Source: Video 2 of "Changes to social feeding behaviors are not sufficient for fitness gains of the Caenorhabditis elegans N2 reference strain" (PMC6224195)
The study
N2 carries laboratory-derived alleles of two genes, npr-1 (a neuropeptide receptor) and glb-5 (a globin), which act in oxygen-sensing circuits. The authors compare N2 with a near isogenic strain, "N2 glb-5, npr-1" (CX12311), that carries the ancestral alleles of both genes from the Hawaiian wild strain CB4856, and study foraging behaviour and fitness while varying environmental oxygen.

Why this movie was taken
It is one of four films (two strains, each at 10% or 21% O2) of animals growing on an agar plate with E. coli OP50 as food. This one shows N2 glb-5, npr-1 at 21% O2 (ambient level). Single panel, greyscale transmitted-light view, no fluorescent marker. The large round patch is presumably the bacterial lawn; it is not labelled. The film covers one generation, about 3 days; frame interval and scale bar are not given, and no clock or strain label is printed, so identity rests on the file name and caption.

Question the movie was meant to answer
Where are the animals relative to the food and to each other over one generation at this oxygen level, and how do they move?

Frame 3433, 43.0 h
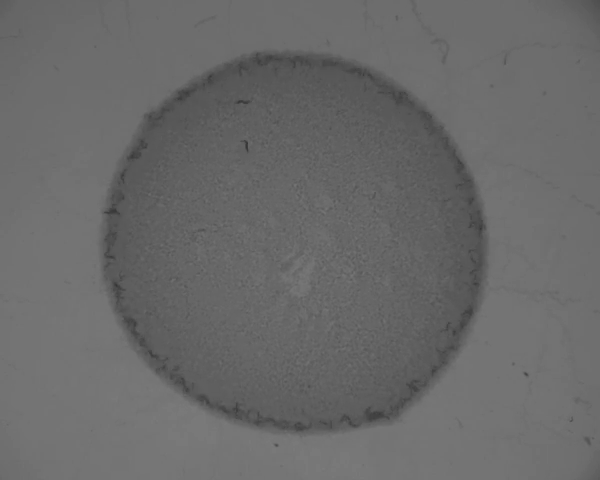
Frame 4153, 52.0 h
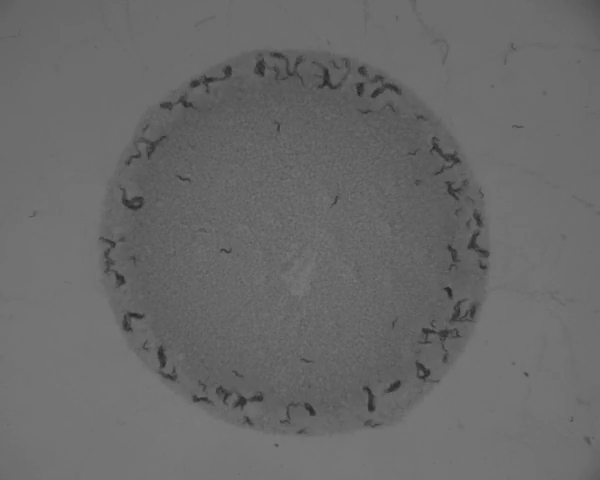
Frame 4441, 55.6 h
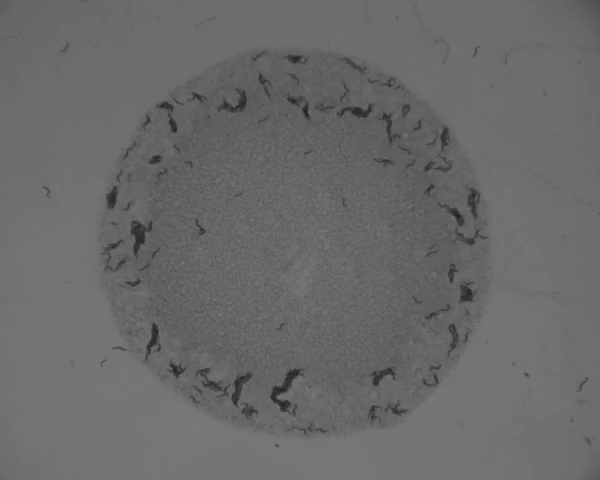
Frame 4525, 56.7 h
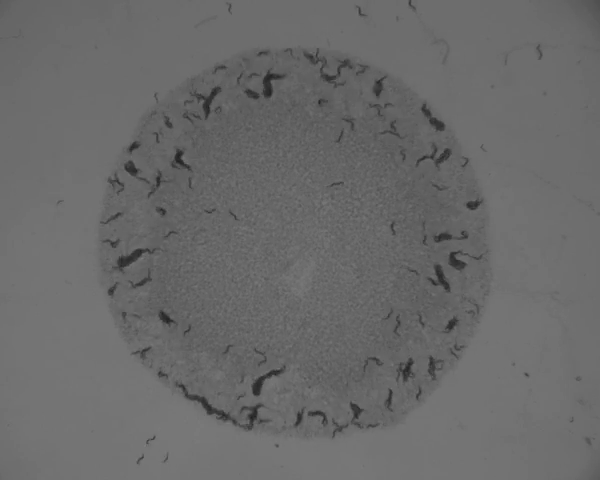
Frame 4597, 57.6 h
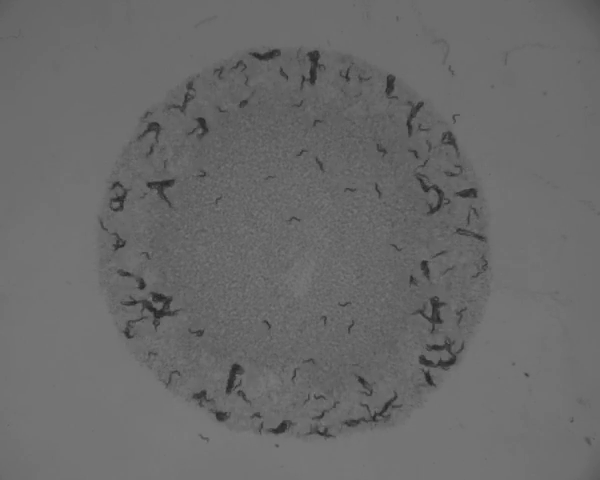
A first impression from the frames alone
A continuous line of larvae breaks into separate, fairly spaced clumps as the edge thins. At 45.3 to 47.3 h the larvae form a nearly unbroken band along the rim. By 49.4 h the band is scalloped, and by 51.4 to 52 h it is separate knots with empty gaps, just as a pale strip opens outside them. The switch is fast and happens around the whole circumference. Inference: clumping may start as an instability of a feeding line, when falling local bacterial respiration makes neighbours the better low-O2 refuge, or when larvae reach a stage at which the npr-1 circuit drives grouping. The notes report the clumping but not this breakup or whether it has a characteristic spacing.

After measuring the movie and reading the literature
Young worms' edge band turns into short-lived clumps
In one film, growing worms that had begun eating down the thick rim of their food patch changed over about three hours from a ragged, constantly reshuffling band into irregular clumps that kept their place for up to about half an hour, much as already described for social worms on food.

The cause of the change could not be tested here, and the one local test available did not support a local food trigger. What follows is one film of one strain at 21% oxygen, with no replicate.

Worms with ancestral npr-1 and glb-5 avoid high oxygen and feed together at the lawn's thick edge. The growing larvae line the rim from about 40 h, and by 52 h there are knots in a wider strip instead.

The change is real but softer than first described. The early line already has gaps, and occupancy barely falls. What changes is how long a pattern lasts. Between 46-48.5 and 50.5-53 h, persistence over 7.5 minutes rises in 24 of 24 sectors and over 15 minutes in 21 of 24. Over an hour it does not rise, so the clumps are short-lived. It was also intermediate at 41-44 h, when the dark rim obscures the worms. Unevenness of worm darkness rises beyond growth in 12 of 12 larger sectors. In projected area alone, the late pattern is no more uneven than random rods; it is the early band that is more even than random. Clumps have no regular spacing, although planted regular clumps are detected.

Thinning usually comes first: in 24 of 24 sectors at 8 of 12 threshold settings, but in only 14 of 24 at the least favourable one. Sectors that thin earlier do not reliably spread or clump earlier. Larval stage, size and worm mass change over the same hours, so these rivals stay open.

The three contrast films lack the change. Edge persistence over one step is 0.69-0.72 here and 0.19-0.55 in the same strain at 10% oxygen and in N2 at either level. Thick clumps are rarer there late on, although the ratio of large to median object size does not separate the films and N2 at 21% ends with one pile.

The source paper reports border aggregation and its loss at low oxygen, and plots bordering at one time point; the figures I opened, 2, 3, 4 and 6, show no time course. Demirbas and colleagues already describe an edge band converging to aggregates, and npr-1 worms failing to cluster on very thick lawns. Ding and colleagues tie cluster movement to food depletion. What is left is modest: the order and timing in a growing cohort. Same-stage larvae on thick and thin rims would test the cause.

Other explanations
These overlap; figures are the chance each is the main driver of the timing.
1. Growth in size and mass crosses a density threshold (about 25%). Seen: rim worm darkness rises from 85,000 (47 h) to 245,000 (53 h). PMC7202895 reports density-dependent patterns. Not excluded.
2. Developmental stage threshold (about 20%). For: change within hours all round, weakly tied to local thinning. No stage marker; not excluded.
3. Visibility and geometry: a dark rim hides worms, and a wider strip opens gaps (about 15%). For: worm contrast rises steadily, projected coverage ends at random-rod level, and persistence was intermediate at 41-44 h. Against: persistence also rises when only the outer rim is measured (21/24 sectors at 15 min), and N2 films with thinned lawns show lower, not higher, persistence.
4. Regular finite-wavelength instability (about 5%, as a description of the pattern). Against: no regular spacing, with a working positive control.

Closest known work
PMC7202895 (Demirbas 2020; passages opened), nearest: Fig 4d-e legend says worms 'form a band around the edge of lawn which eventually converges to aggregates', with oxygen-driven phase separation, density-dependent patterns, and no npr-1 clusters on very thick lawns. Same: edge band then aggregates; thickness suppresses clusters. Differs: thousands of worms placed outside the lawn; here larvae grow up on it and thin its rim, with many small short-lived clumps. Left as new: only that order and timing in a growing cohort, from one film.
PMC6522220 (Ding 2019; passages opened): npr-1 adults go through transient, aggregation and swarming phases; movement coincides with local food depletion. Differs: 40 young adults, thin lawns made to avoid a thick rim, no band stage.
PMC3937155 (Andersen 2014; passages opened): npr-1-dependent edge aggregation may deplete food. Differs: no pattern time course in the passages read.
PMC13252393 (2026 preprint; search abstract only, not opened): networks then a travelling wave in large crowds.

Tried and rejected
Coverage and gap counts: weak, threshold-dependent. Random-rod null on projected area: no excess clumping late. Spectrum and spacing: no characteristic wavelength. Local timing: order mostly holds, correlation not above rotation null; thick-clump onset found in only 7 of 24 sectors. Persistence at 60 min: no rise. Object-size ratio: does not separate this film from contrasts. Control thickness is unusable before about 0.85 of the films because the dark rim is counted as thick. In the N2 10% film edge unevenness jumps to 0.61 at 0.95; unexplained, and that film's brightness changes between frames. One control run returned nothing and was repeated.

